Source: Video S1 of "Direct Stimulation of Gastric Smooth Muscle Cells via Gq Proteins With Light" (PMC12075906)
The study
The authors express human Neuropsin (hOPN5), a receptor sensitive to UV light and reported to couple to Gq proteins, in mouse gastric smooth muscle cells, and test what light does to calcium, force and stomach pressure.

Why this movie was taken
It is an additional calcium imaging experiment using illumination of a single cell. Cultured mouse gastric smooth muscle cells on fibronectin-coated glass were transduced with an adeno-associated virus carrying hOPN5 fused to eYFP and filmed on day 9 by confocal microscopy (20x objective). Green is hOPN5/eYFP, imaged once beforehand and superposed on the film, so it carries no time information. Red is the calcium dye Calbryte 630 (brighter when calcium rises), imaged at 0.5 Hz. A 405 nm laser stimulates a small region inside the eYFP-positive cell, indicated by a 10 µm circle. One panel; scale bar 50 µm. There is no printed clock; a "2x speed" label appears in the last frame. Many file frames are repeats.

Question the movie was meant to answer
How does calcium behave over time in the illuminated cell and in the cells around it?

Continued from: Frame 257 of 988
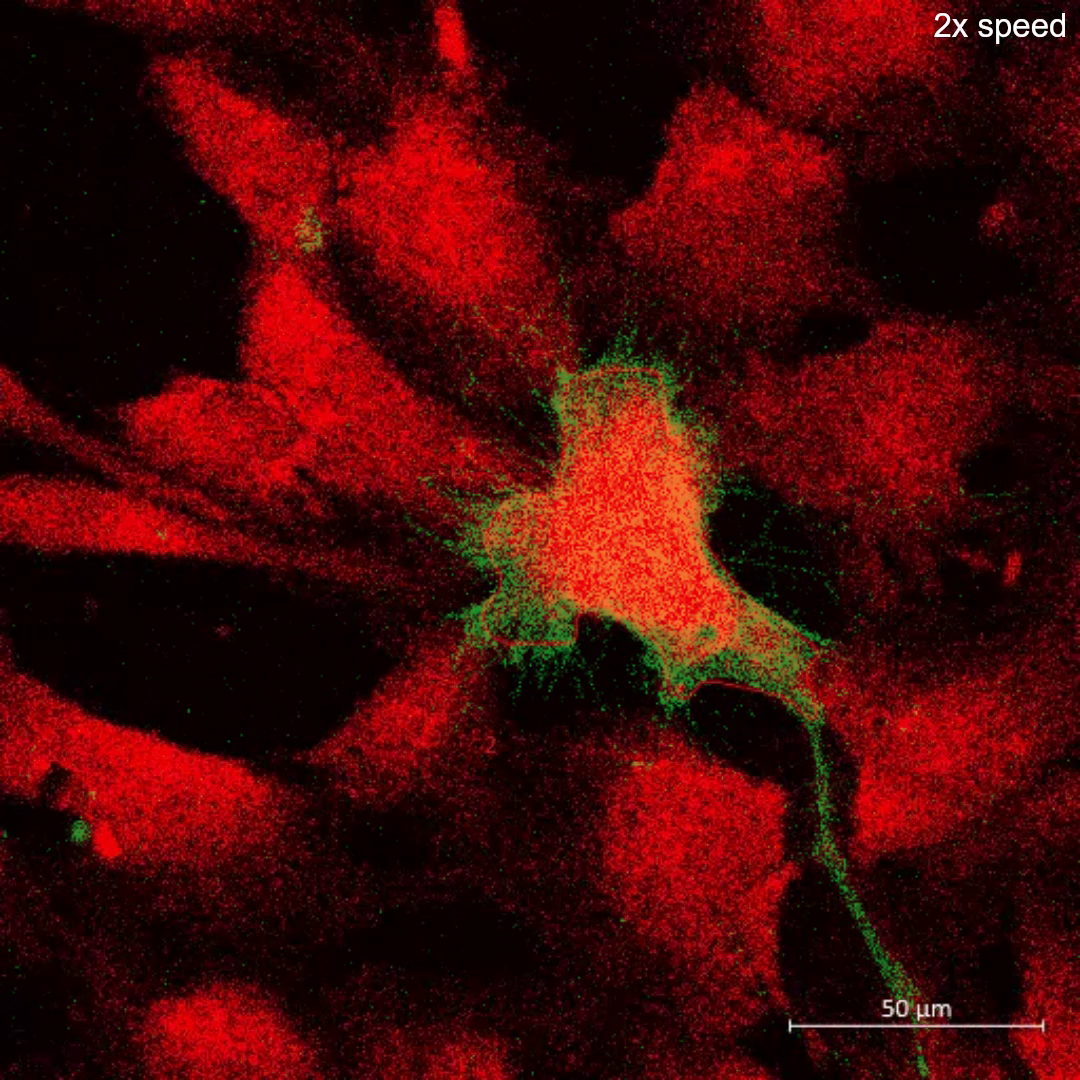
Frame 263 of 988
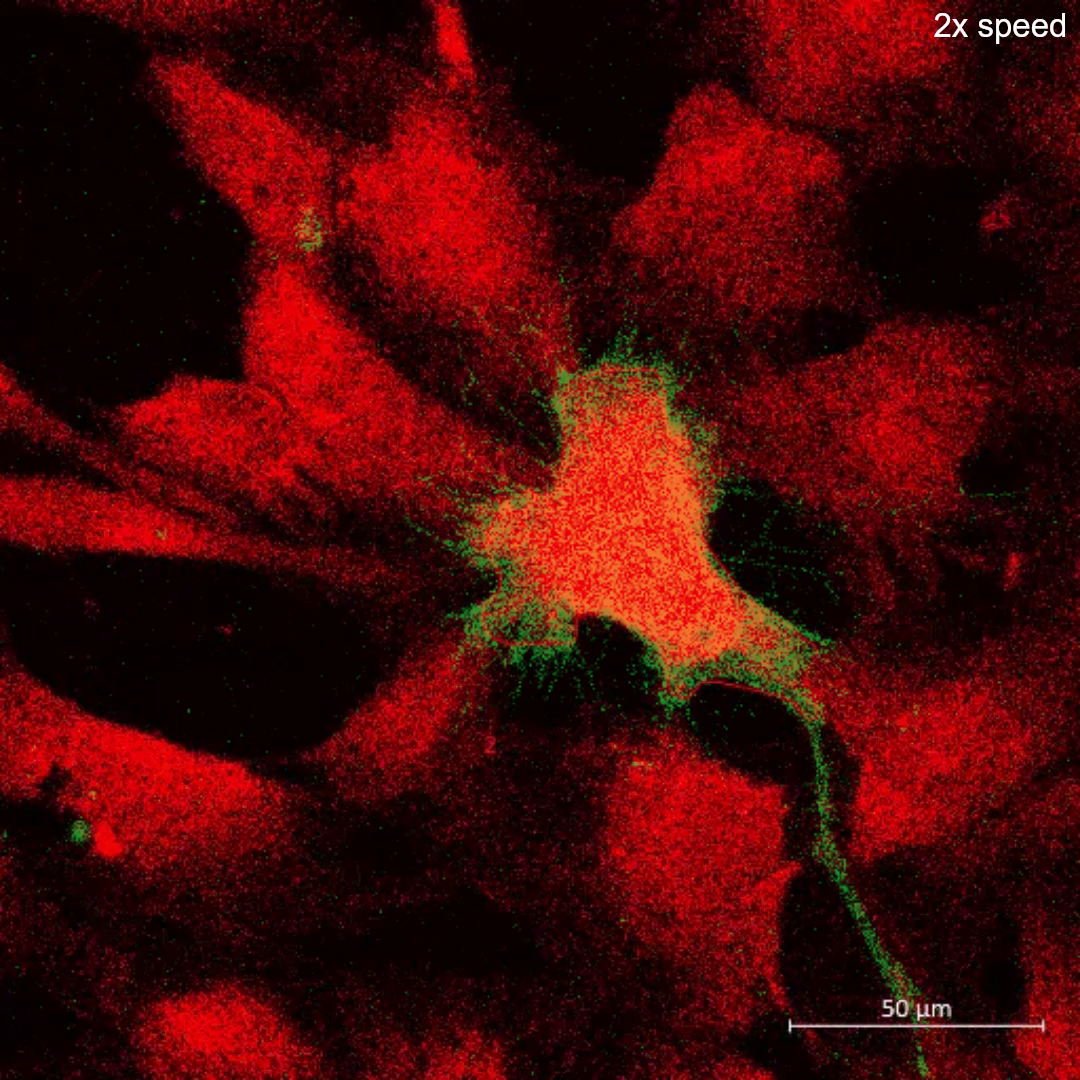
The hOPN5 cell's calcium response is now nearly cell-wide. Calbryte 630 rises in one step between distinct images, filling the upper left flat edge almost to its margin, most of the top lobe and the arm leading to the tail. The lower left edge, farther from the spot, is filling but lags, and the tail base has just begun to rise. The left boundary of strong signal moves roughly 10 µm. If the images are 2 s apart, that is a few µm/s, gradual enough for IP3 and calcium diffusing into the flat margins with some regenerative store release along the way. The thick body is at the display ceiling, so whether calcium there is still rising cannot be judged.

The neighbours do not join in, even where they adjoin the bright cell. Any gap-junction or ATP signal so far remains too weak to raise their calcium visibly. The expressing cell's outer margin shows no clear retraction.

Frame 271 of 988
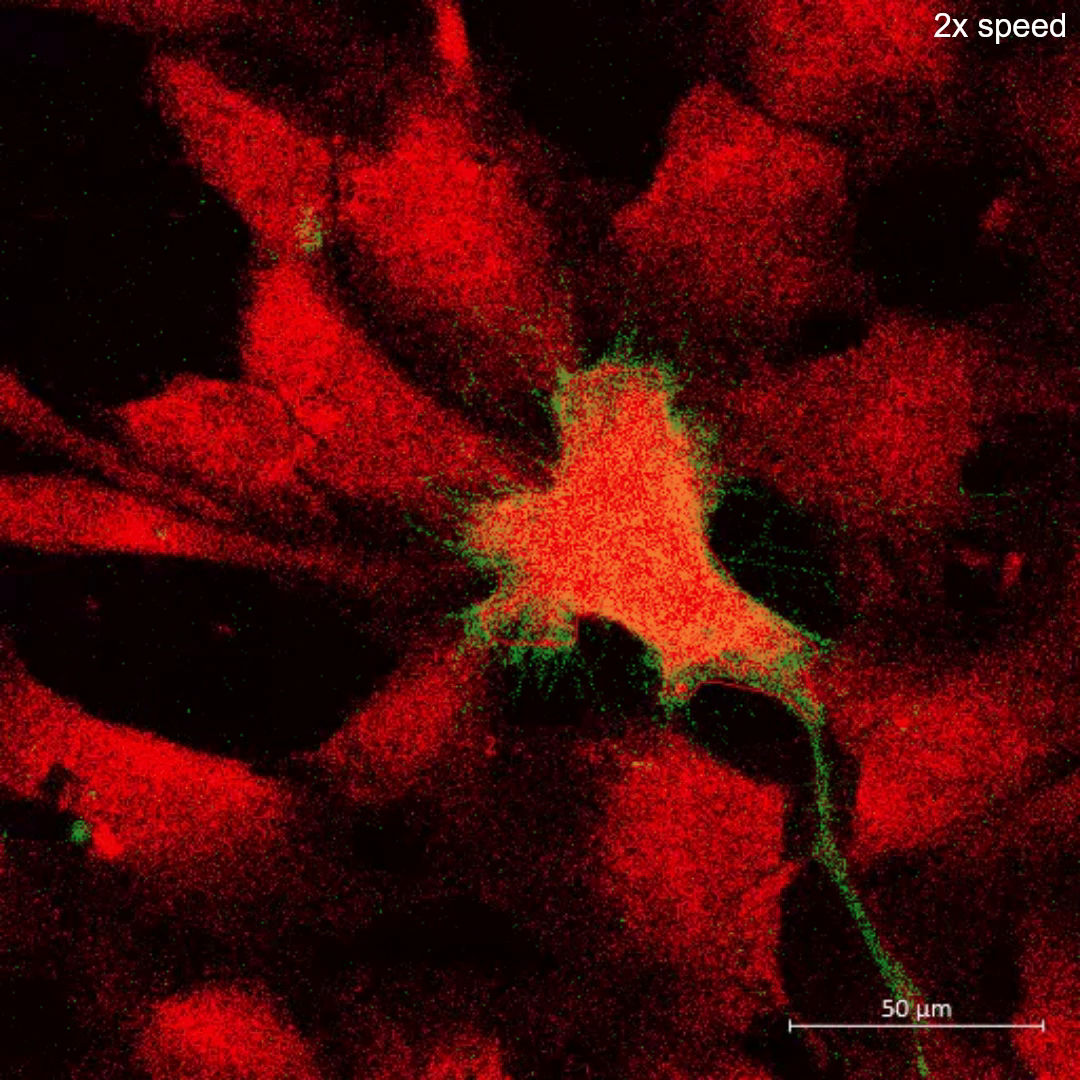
Calcium keeps advancing into the last thin parts of the hOPN5 cell, so the response is now limited by spread rather than confined to the lit site. In one step between distinct images, Calbryte 630 extends roughly 10 µm further into the base of the tail and brightens the lower left flat edge, which had lagged. The long tail itself stays dim, and the top lobe changes little. These late regions lie farthest from the illuminated upper body, which fits IP3 and calcium moving outward with some store release on the way. Thin margins holding less sarcoplasmic reticulum could also respond later. The body is too close to display saturation to show whether calcium there has peaked.

Neighbours still show no sustained rise or wave starting at their contacts with the bright cell. Their edges sharpen again at several sites together, as expected from small focus shifts. So any coupling signal remains below what raises their calcium visibly.

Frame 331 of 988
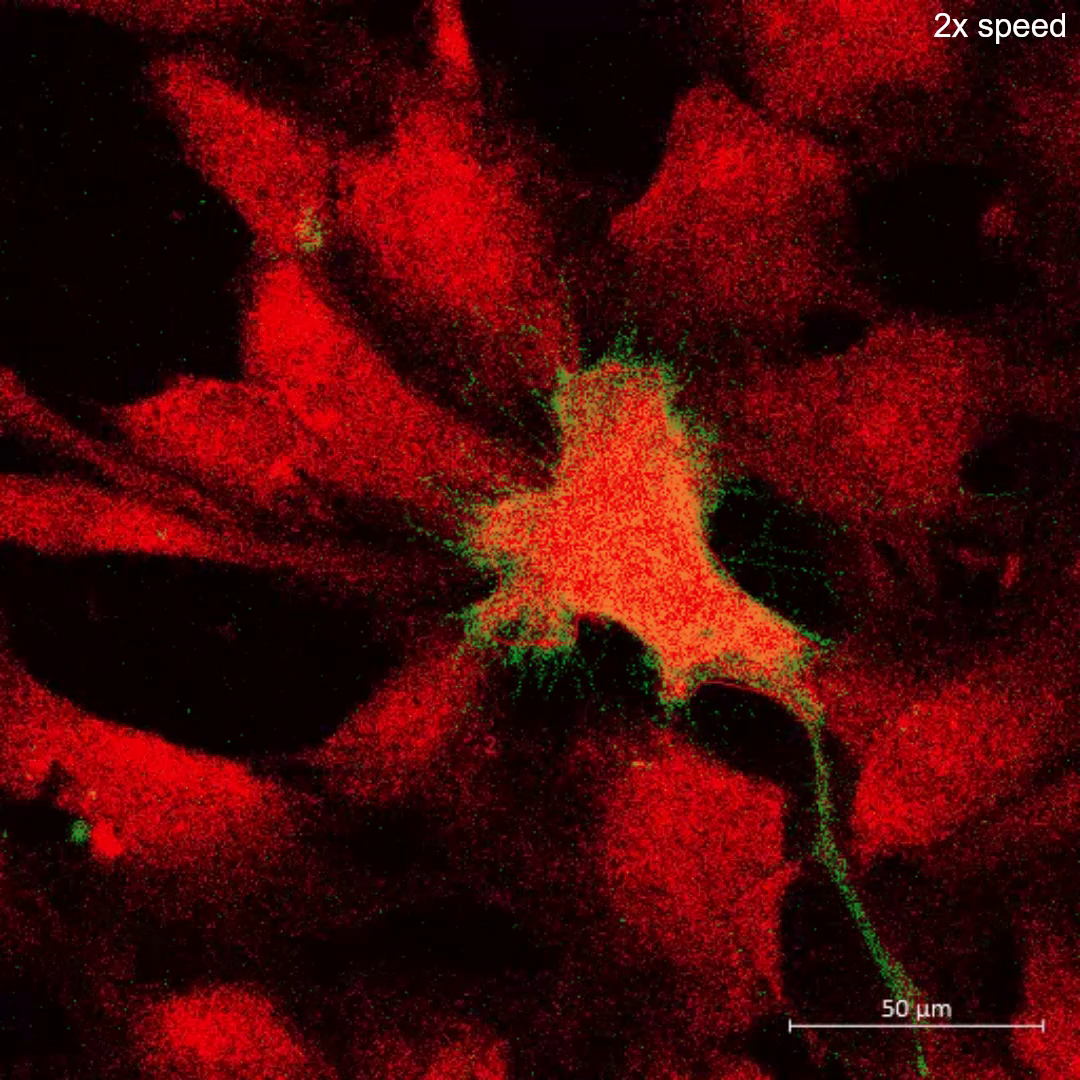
The hOPN5 cell's calcium reaches its peak and has already begun to fall at the far margins, while the thick body stays high. Calbryte 630 rises for a few more images in the lower left flat edge and tail base, and then seeps weakly into the first 10–20 µm of the long tail, by up to about half its resting level. The top lobe and upper left edge peak within the first few images and then lose about a tenth of their rise. The body sits at the display ceiling for all eight distinct images, roughly 16 s if they are 2 s apart, so its true course is hidden. No oscillation shows in the unsaturated parts.

The fall starts soon after the peak and is slow, so something is probably still opposing clearance. Lingering IP3 and store-operated calcium entry are candidates. A receptor that stays active is less favoured, because in HEK cells the light effects of hOPN5 stopped at once when the UV ended, despite its bistability (PMC8975936). Laser injury could also hold calcium high.

Neighbours show no rise, even beside this prolonged source, so coupling to them looks weak or absent. The body's calcium signal does not pull back from the fixed eYFP margin, so any force is probably held by adhesion to the glass.

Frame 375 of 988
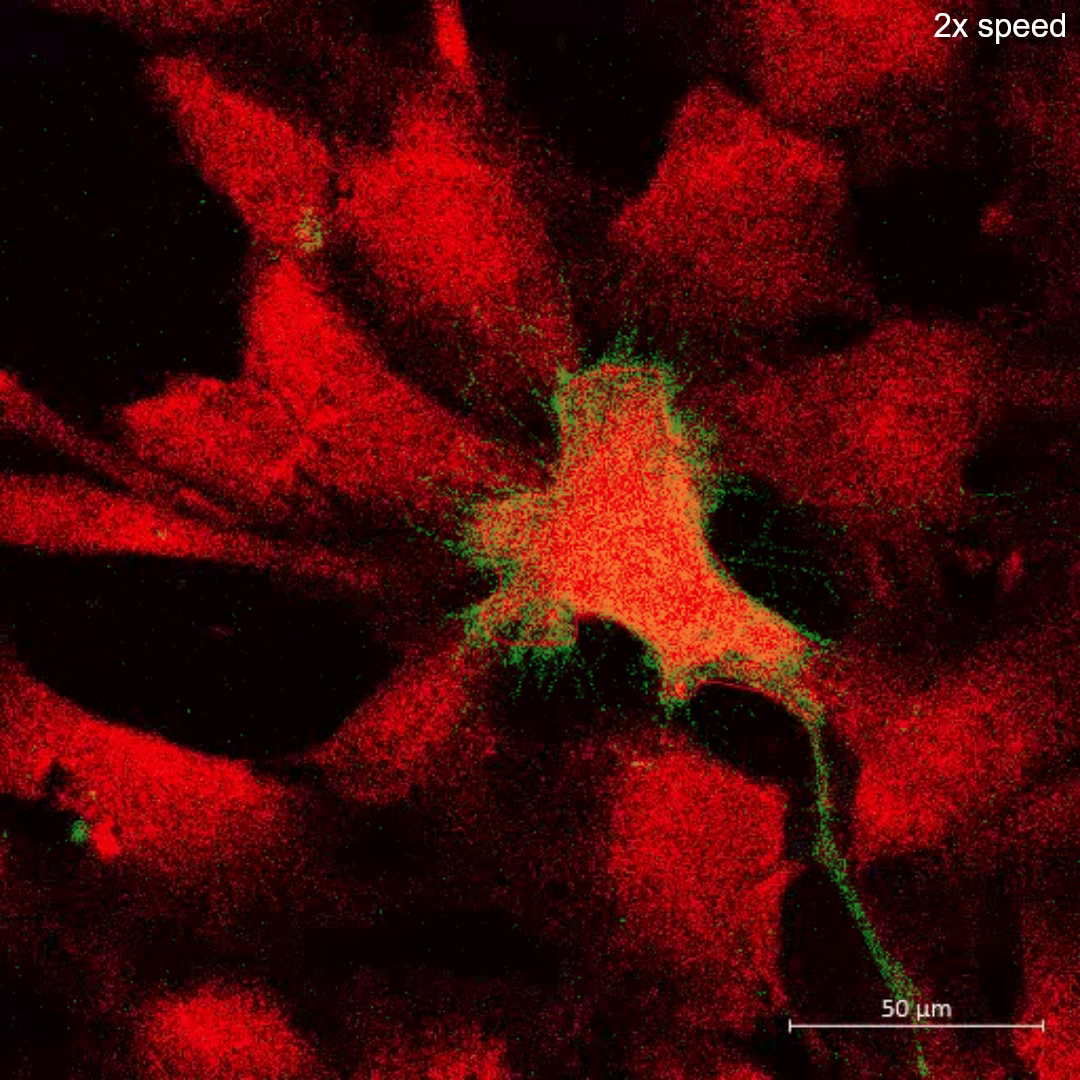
The hOPN5 cell's recovery is under way, as calcium removal outpaces supply. Calbryte 630 fades gradually in the left flat edges, the top lobe and the tail base, which together have lost roughly a quarter of their peak rise, and the fully bright area of the body shrinks inward. The lit upper body has only just begun to fall below the display ceiling, and the lower centre remains at it, so a fall there could be hidden. The thin margins have much membrane for their volume, so plasma membrane pumps and sodium-calcium exchange may clear them quickly while IP3-driven release wanes.

The slow decline, over roughly 12 s if images are 2 s apart, suggests that some release or entry still opposes clearance. It also weakens the case for severe membrane injury, though dye leakage or bleaching could mimic recovery.

Neighbours show no wave or sustained rise. The cell above looks slightly clearer near its contact, but edges sharpen elsewhere too, so focus is likelier than coupling.

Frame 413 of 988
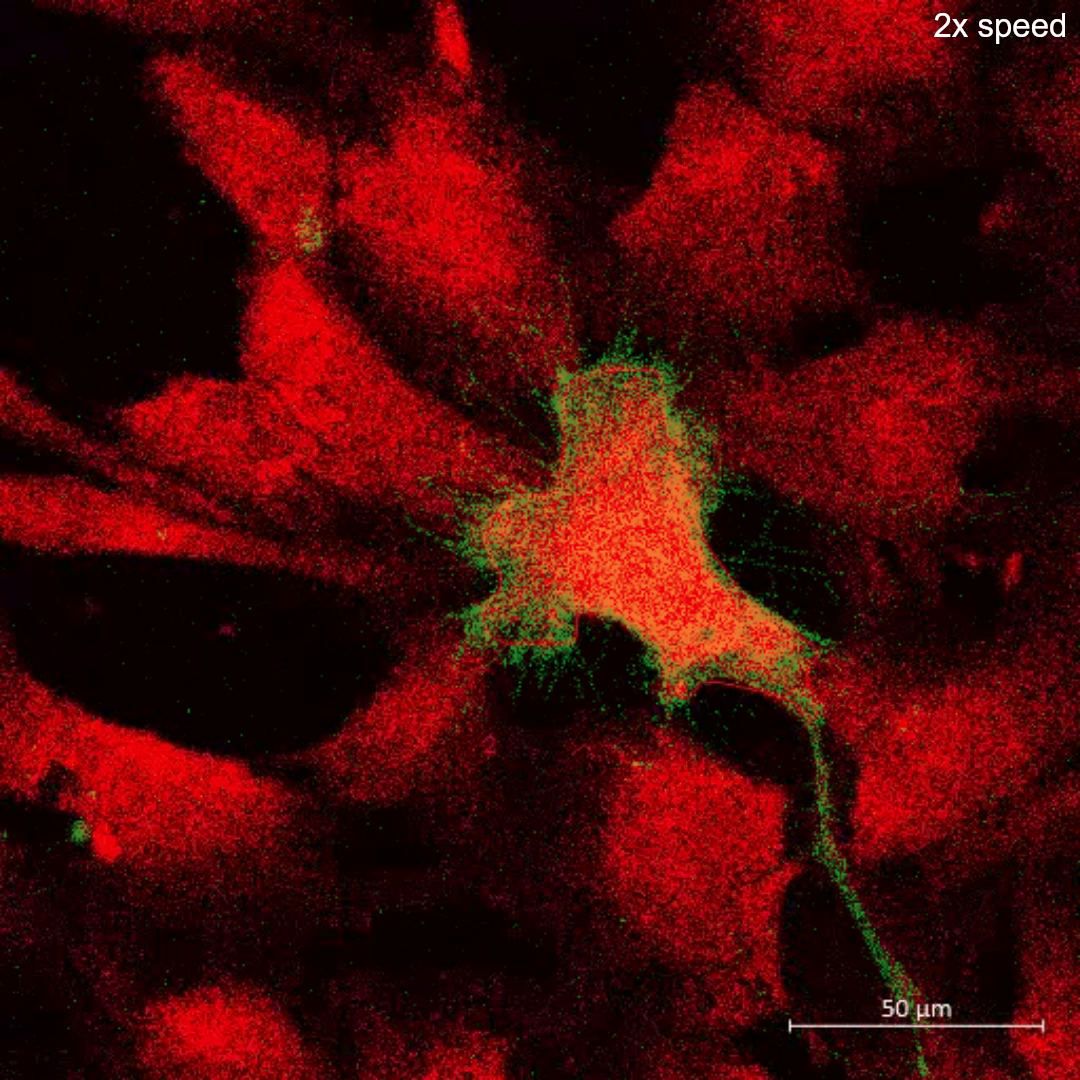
The hOPN5 cell continues its slow recovery, with calcium removal still ahead of supply. Calbryte 630 fades further in the top lobe and lower left flat edge over several distinct images, roughly 10 s if they are 2 s apart, while the upper left edge and tail base change less. The upper body and its shoulder now weaken slightly too, and the fully bright area shrinks by about a fifth. The lower centre stays at the display ceiling, so it may be falling unseen.

This retreat is much slower than the rise. Pumps and sodium-calcium exchange are therefore probably working against continuing IP3-driven release or store-operated entry. The gradual fall in the same margins over successive images makes a brief focus shift unlikely as the cause. Bleaching of the dye is also unlikely to explain it, since the neighbours do not fade with it.

No neighbour develops a sustained rise or wave, including those beside the expressing cell. Their outlines and texture fluctuate without a consistent direction, so the calcium response remains confined to the lit cell.

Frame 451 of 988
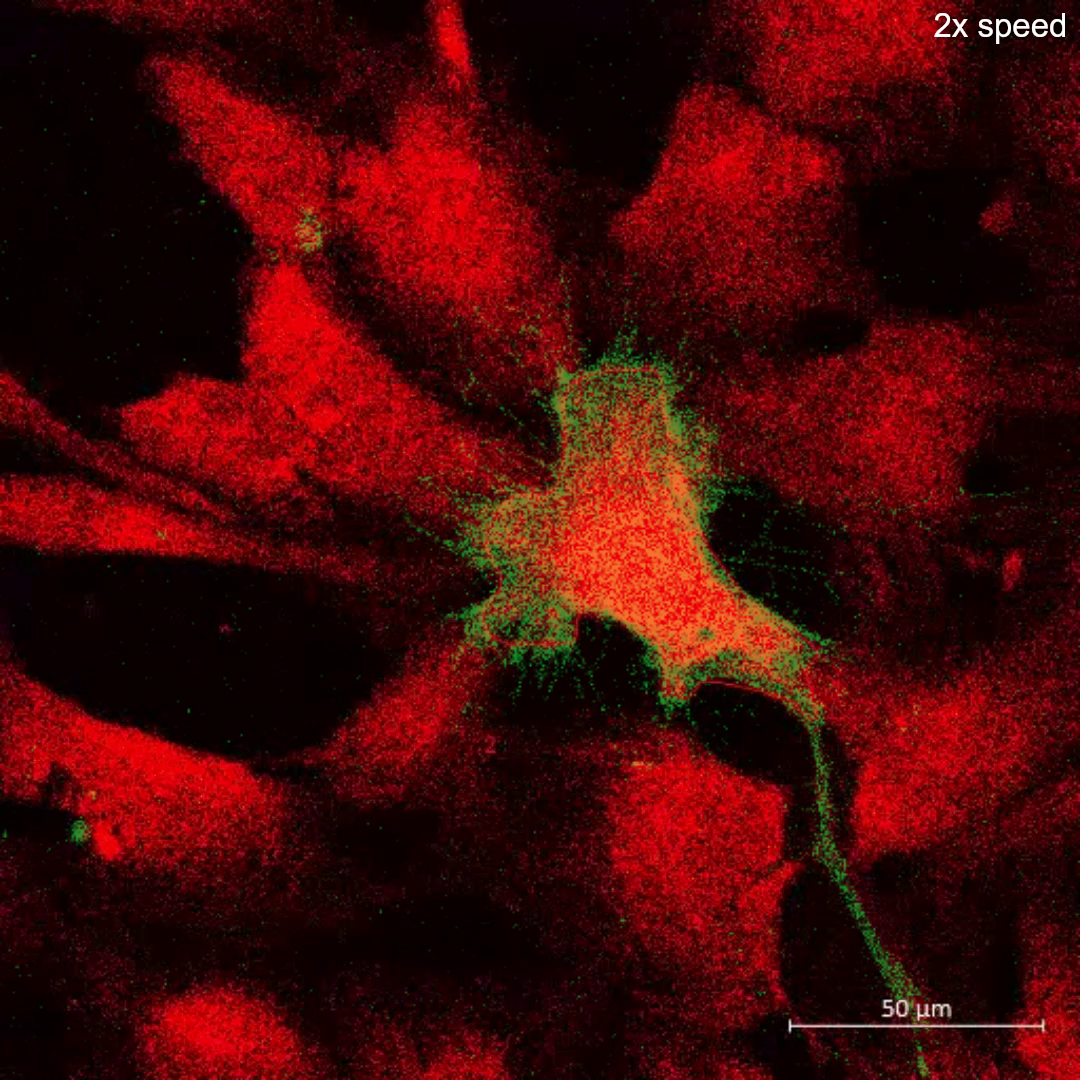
The hOPN5 cell's recovery now extends deeper into the thick body, so calcium clearance is gaining on supply beyond the thin margins. Over five distinct images, roughly 10 s if they are 2 s apart, Calbryte 630 fades gradually in the top lobe, both left flat edges, the tail base and the upper shoulder of the body. The lobe and lower left edge have now lost more than half of their peak rise. The strongest signal shrinks toward the thick centre, where saturation may still hide a decline.

The upper body, where the 405 nm spot was placed, is not the last region to stay high. That argues against a persistent calcium leak from laser damage there. It fits IP3-driven release waning across the whole cell while pumps and exchangers empty thin regions first. Local dye bleaching, or a focus shift that dims the thinner parts, could exaggerate the pattern.

The neighbours still show no sustained rise or wave. Their edges sharpen together in the latest image, probably from focus, so the response stays in the lit cell even as it declines.

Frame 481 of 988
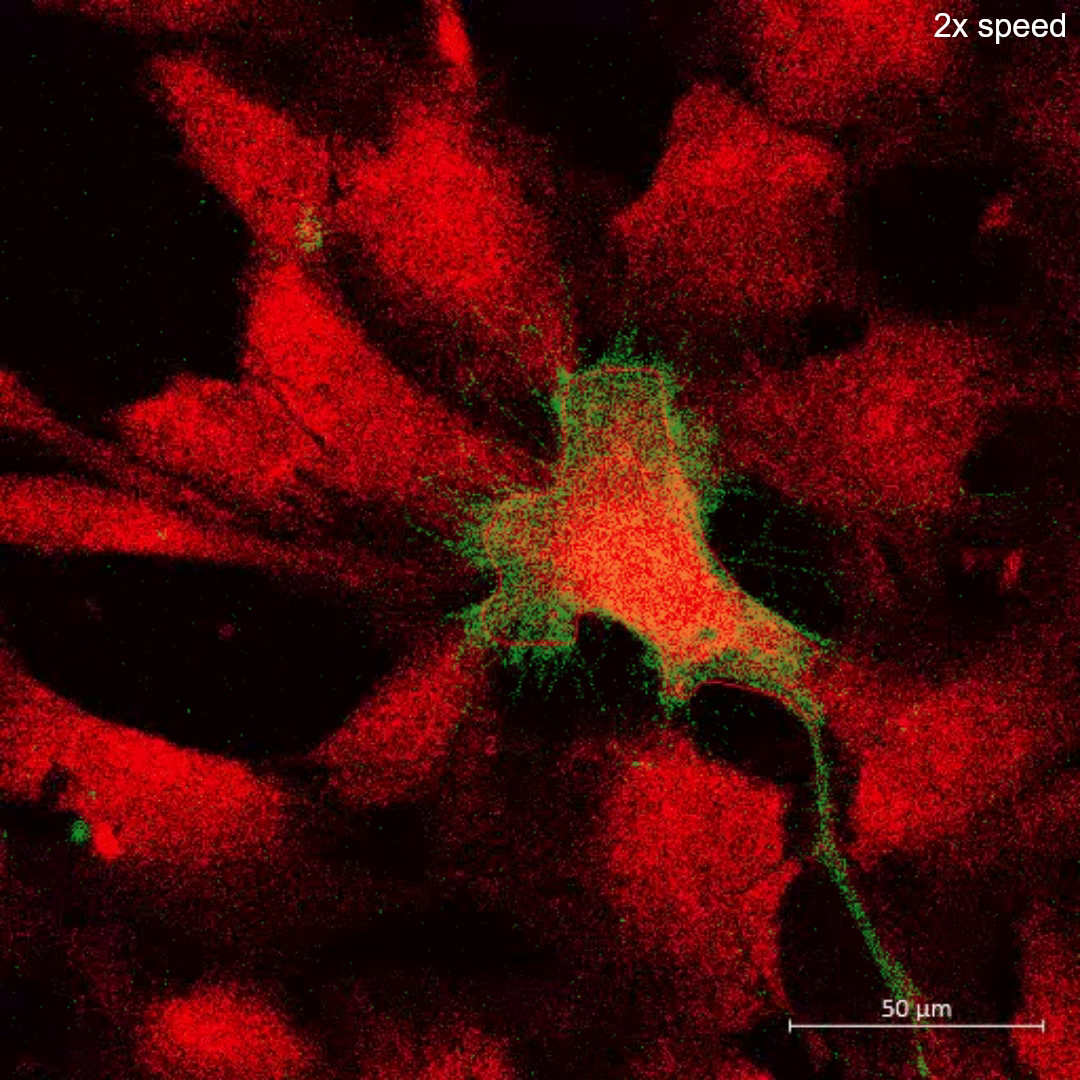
The hOPN5 cell keeps clearing calcium, and high calcium is now increasingly restricted to its thick body. Over roughly 8 s, if images are 2 s apart, Calbryte 630 fades further in the top lobe and its junction with the body, and by as much in the left flat edges. These regions are down to about 50% above rest. The centre and the arm leading to the tail remain at the display ceiling. The decline is gradual, without a renewed rise or oscillation, as expected if IP3 production is waning while residual release or store-operated entry still slows the pumps and exchangers. The thick centre probably has more store and less membrane per volume, so it should empty last, though saturation hides its true course.

No neighbour shows a sustained rise. A narrow cleft opens or sharpens between two neighbours to the left, and other outlines sharpen too. Focus change is therefore likelier than contraction, although slight retraction there is possible. Coupling remains undetected even after prolonged elevation in the lit cell.

